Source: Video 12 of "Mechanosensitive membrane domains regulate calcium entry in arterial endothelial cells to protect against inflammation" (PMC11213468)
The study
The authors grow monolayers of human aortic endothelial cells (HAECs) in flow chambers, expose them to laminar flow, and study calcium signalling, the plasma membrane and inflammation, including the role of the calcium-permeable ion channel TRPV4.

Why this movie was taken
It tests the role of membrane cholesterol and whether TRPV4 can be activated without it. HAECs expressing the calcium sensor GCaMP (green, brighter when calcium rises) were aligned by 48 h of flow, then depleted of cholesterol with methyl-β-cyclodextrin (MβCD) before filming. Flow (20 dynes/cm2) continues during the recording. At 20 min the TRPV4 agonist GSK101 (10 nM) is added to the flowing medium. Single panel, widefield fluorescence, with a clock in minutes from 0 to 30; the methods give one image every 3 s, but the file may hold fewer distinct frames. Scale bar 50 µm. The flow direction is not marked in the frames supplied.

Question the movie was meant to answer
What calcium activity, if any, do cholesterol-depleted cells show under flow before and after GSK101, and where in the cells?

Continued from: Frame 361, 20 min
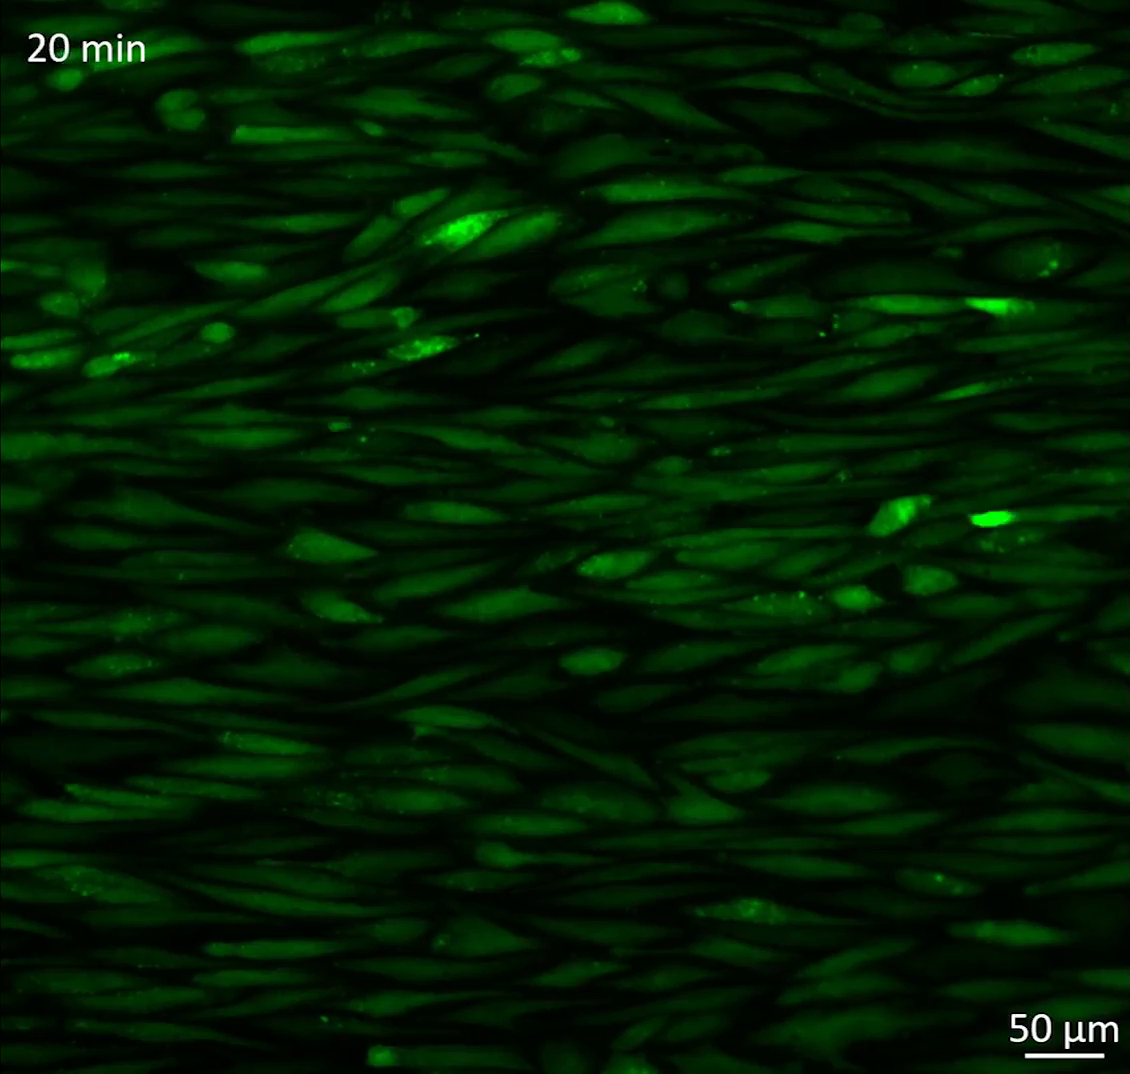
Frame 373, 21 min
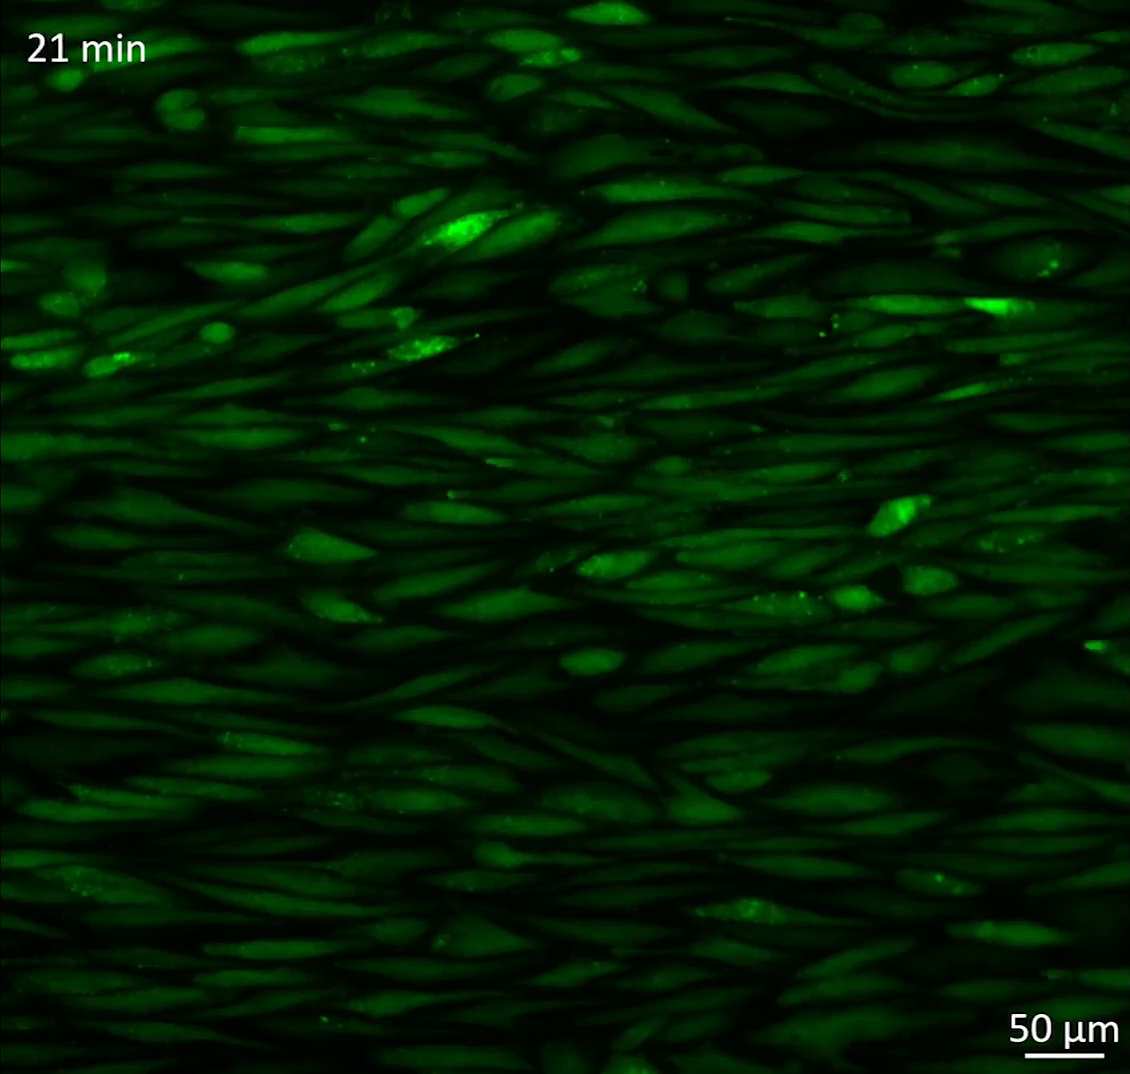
The cholesterol-depleted cells keep firing after GSK101, each briefly and at its own end, while the sheet does not brighten as a whole. The intense GCaMP signal beside the rounded cell and the one near the lower edge vanish within the minute. The spindle tip in line with the wedge brightens further, then returns to baseline without moving. That rise and fall in place favours a calcium transient in an attached cell over passing debris, at least there.

New small sites then appear at other spindle tips, several at the same end as before, the brightest in a cell at the field's edge. TRPV4 is probably opening in bursts at these ends, with pumps and stores clearing calcium before it fills the cell body. Neighbours do not fire in sequence, so each cell seems to respond independently. Continued firing at new sites makes a one-off medium-switch disturbance less likely, though not excluded, and suggests cholesterol loss left some polarised, agonist-responsive channels.

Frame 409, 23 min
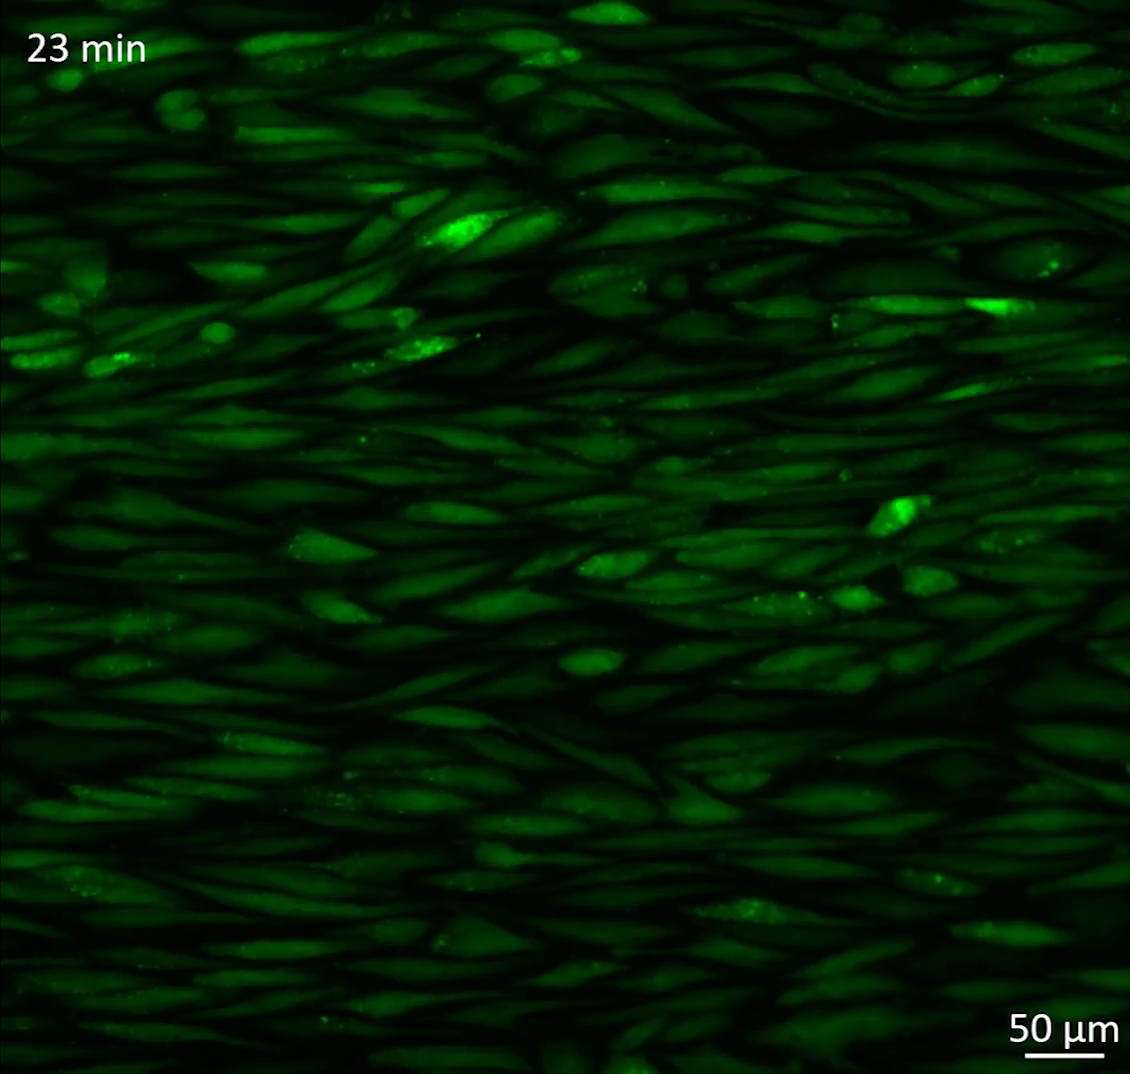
The cholesterol-depleted cells keep answering GSK101, and some ends now fire repeatedly. The spindle in line with the wedge, quiet at 21 min, brightens again at its tip for about a minute, fades, and flickers weakly once more; the raised GCaMP signal stays within roughly the last 10 µm of the cell, as in its first event. Two tips in the middle of the sheet that were lit at 21 min go dark and then light again, and the edge cell's end flickers back at about half strength. Return to the same tips argues against passing fragments or a single medium-switch disturbance.

TRPV4 is probably clustered or coupled to stores at these ends, opening in bursts that pumps and store uptake clear. The longer event without spread suggests prolonged or repeated local entry that clearance still contains.

By 23 min one spindle near the brightest cell has brightened over a longer stretch, some tens of micrometres, so calcium can sometimes outrun clearance, perhaps with store release. Most others stay dim and no wave passes between neighbours. Fewer sites are lit per image than in the first minute after GSK101. The sparse response is consistent with few available channels or a low 10 nM dose.

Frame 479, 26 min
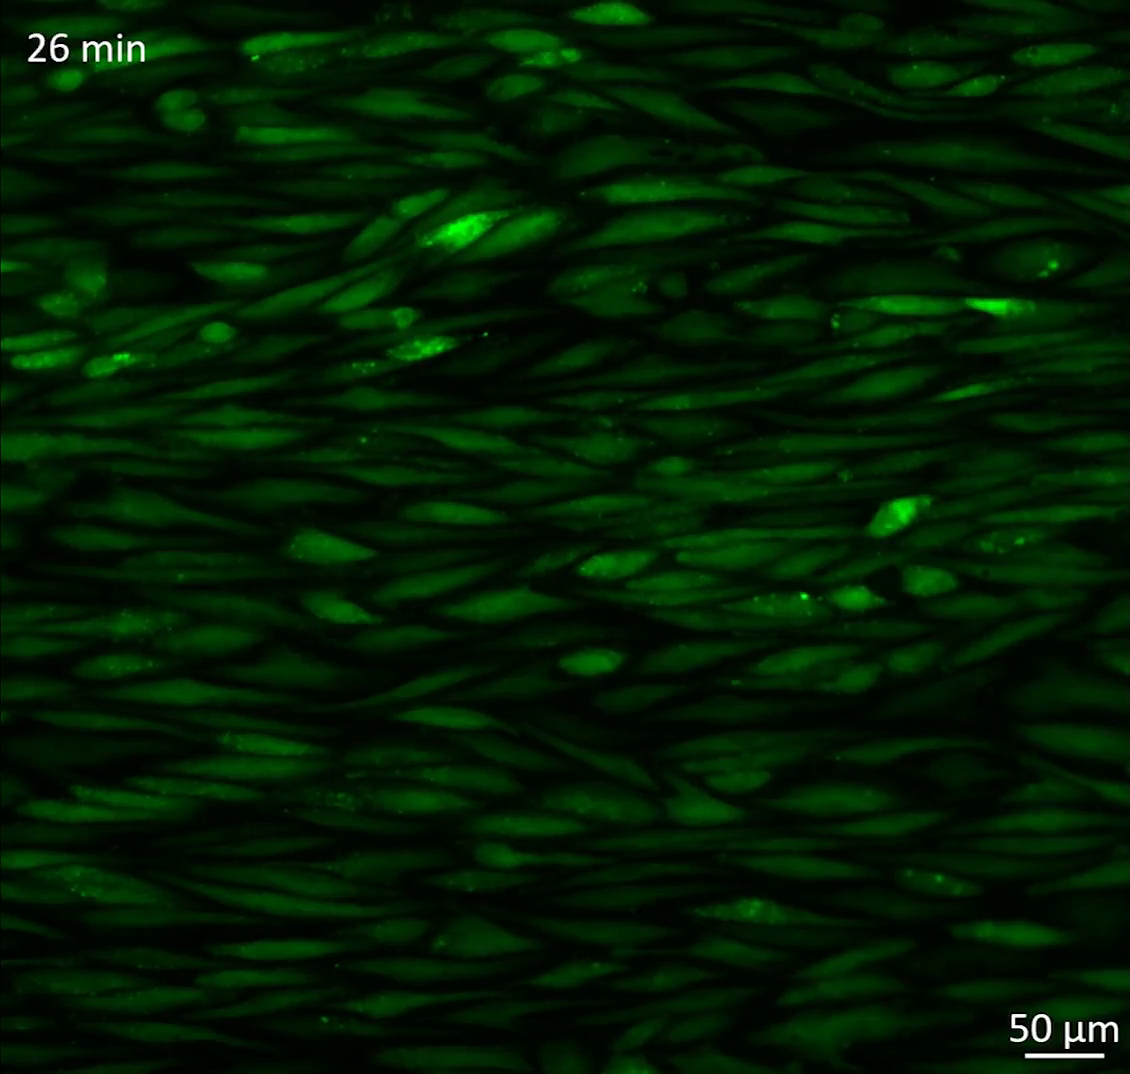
The cholesterol-depleted cells still answer GSK101, but fewer ends fire, each briefly. The spindle near the brightest cell that had raised calcium along a longer stretch returns to baseline soon after 23 min, and just as it does another spindle, in the middle of the sheet, lights over about 30 µm and is dark again 20 s later. Even a spread signal is therefore cleared rather than held. The tip in line with the wedge fires again at 24 min, as strongly as at any time so far and still within its end, then goes dark and rises only weakly near 25 min. Reactivation at this one tip favours a fixed site where TRPV4 opens in bursts and clearance resets calcium between them.

The edge cell's end also fires again at 26 min, and single brief signals appear at other tips, including a few in the upper sheet, mostly on the same side of their cells as earlier sites. Most spindles stay dim, with no relay between neighbours. From about seven lit sites per image near 23 min, the sheet falls to two or three by 24 to 25 min and at times to none, so the decline is real at this sampling, though brief spikes between images are unseen. It could reflect TRPV4 desensitising or stores emptying. The absence of a sustained rise argues against calcium overload in the sheet.

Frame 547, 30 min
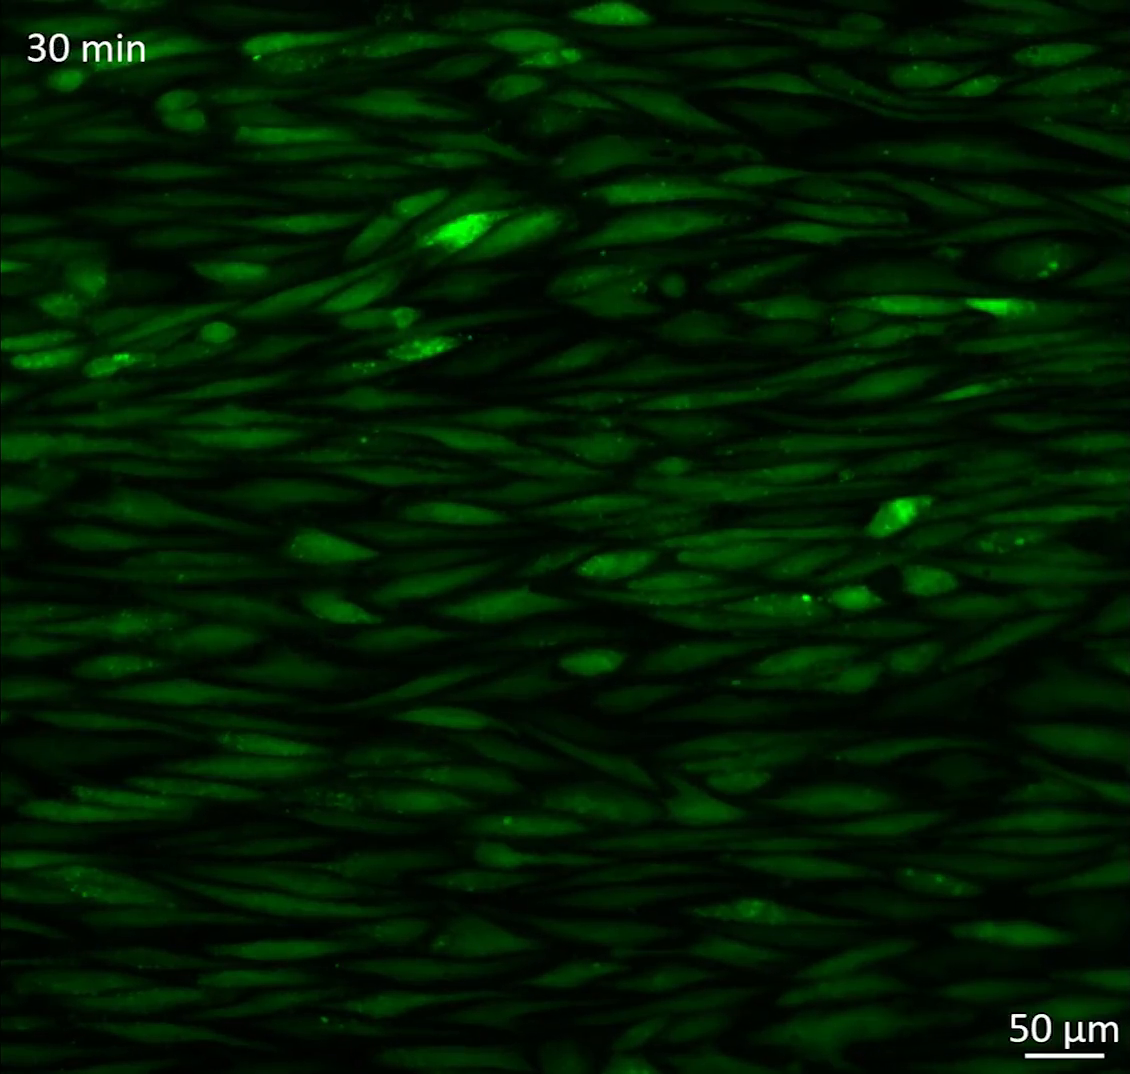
The cholesterol-depleted cells become much quieter but do not stop signalling by 30 min. The repeatedly firing tip in line with the wedge fires once more at 27 min, together with a couple of ends at the field's edges, and then stays dark. Single tips flash at about 28 and 29 min, and in the last half minute a bright, compact GCaMP signal appears at the end of a cell below the rounded cells, at a place that had fired at 21 min, while a tip near the lower edge lights again. Both are gone in the final image. Most images now show no lit site, against about fourteen just after GSK101, and transients between images could still be missed.

If GSK101 is still present, TRPV4 may be desensitising through calcium-calmodulin feedback or leaving the surface, as it does within 20 min of a higher dose in other endothelial cells [PMC6351496]; emptied local stores could also weaken amplification. Late firing at old sites suggests some channels there stay usable.

Small puncta shift or grow beside a speckled cell, and one appears in the lower sheet and persists, which fits moving vesicles or debris better than calcium spikes. The brightest cell gains about a tenth in signal, perhaps by rounding up. The sheet stays attached and aligned, without the retraction that strong TRPV4 activation can cause in other work.

Overall, cholesterol-depleted cells were almost silent under shear, then gave sparse, brief, mostly end-localised signals after GSK101. This suggests that TRPV4 remains agonist-responsive but poorly engaged by flow; untreated and TRPV4-blocked cells would be needed to confirm it.

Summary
Aortic endothelial cells normally turn shear into calcium signals through entry channels such as TRPV4, ATP release and internal stores, while pumps restore the resting level. In other work, cholesterol-rich membrane helps to organise this system: shear-evoked ATP release in caveolae-rich membrane is lost after MβCD [PMC6297820]. Here, cells aligned by flow and depleted of cholesterol stayed attached and elongated, with low, steady GCaMP signal for nearly 20 min of shear. The one clear exception was a flash about 33 µm long at a spindle end between 12 and 13 min, probably a calcium transient; a tiny tip spot at 3 min and a faint patch at 6 min were too small to interpret. At 20 min, as GSK101 was added, about fourteen scattered sites lit up within one image, mostly cell ends, and most lasted less than a minute. Some fired again at the same tip, and in at least two spindles the raised calcium extended some tens of micrometres before clearing. No wave was seen to cross between neighbours. Activity fell several-fold within about 4 min but single ends still flashed up to 30 min. TRPV4 probably opened in local bursts that pumps and stores cleared, so the channels seem to remain usable but poorly engaged by flow.

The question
Under flow alone, cholesterol-depleted cells showed almost no visible calcium activity. In the study's own movie of untreated aligned cells at the same shear (Supplemental video 2), the same counting, scaled for brightness, finds about 40 events at cell ends in 15 min, against three brief signals here in 20 min. It is a different culture, so this supports an effect of cholesterol loss without proving it. After GSK101, a minority of cells gave brief signals, mostly at their tips and nearly always at the same end where the cell body can be made out, occasionally spreading along the cell. The movie answers what activity occurred and where fairly clearly, although its distinct images come about 20 s apart, so shorter transients and fast waves could be missed. It only partly answers why: it has no vehicle or TRPV4-blocked cells, and without a marked flow direction the active end cannot be called upstream or downstream.

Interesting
1. One tip, in line with the bright wedge, fired repeatedly between 20 and 27 min, each time within roughly the last 10 µm of the cell, and as strongly at 24 min as at first. A fixed TRPV4 cluster may start each event, with strong local clearance keeping it there; in other spindles, store release may let it spread. I am confident of the repeated site, but not of the mechanism. Imaging tagged TRPV4 with GCaMP, with and without store depletion, would test it.

2. Activity declined within about 4 min of GSK101 addition, from about fourteen sites in the first image to two or three, and later often none, yet late flashes returned to old sites at 27 and 30 min. TRPV4 may desensitise or leave the surface, as it does after a higher dose in other endothelial cells [PMC6351496], or stores may empty; missed spikes could exaggerate the decline. I am fairly confident of the decline. Tests include continuous fast imaging with agonist confirmed present, a second dose, ionomycin to check the sensor, and surface labelling of TRPV4.

3. Active cells did not visibly recruit neighbours, and most cells never visibly responded. Local signals may be too small to cross gap junctions or release enough ATP, and cells may differ in TRPV4 at the surface or in remaining cholesterol. I am fairly confident of the sparse pattern, but the cause is a guess. Staining the same cells for both after imaging, a GSK101 dose series, and uncaging calcium in single cells would test these ideas.

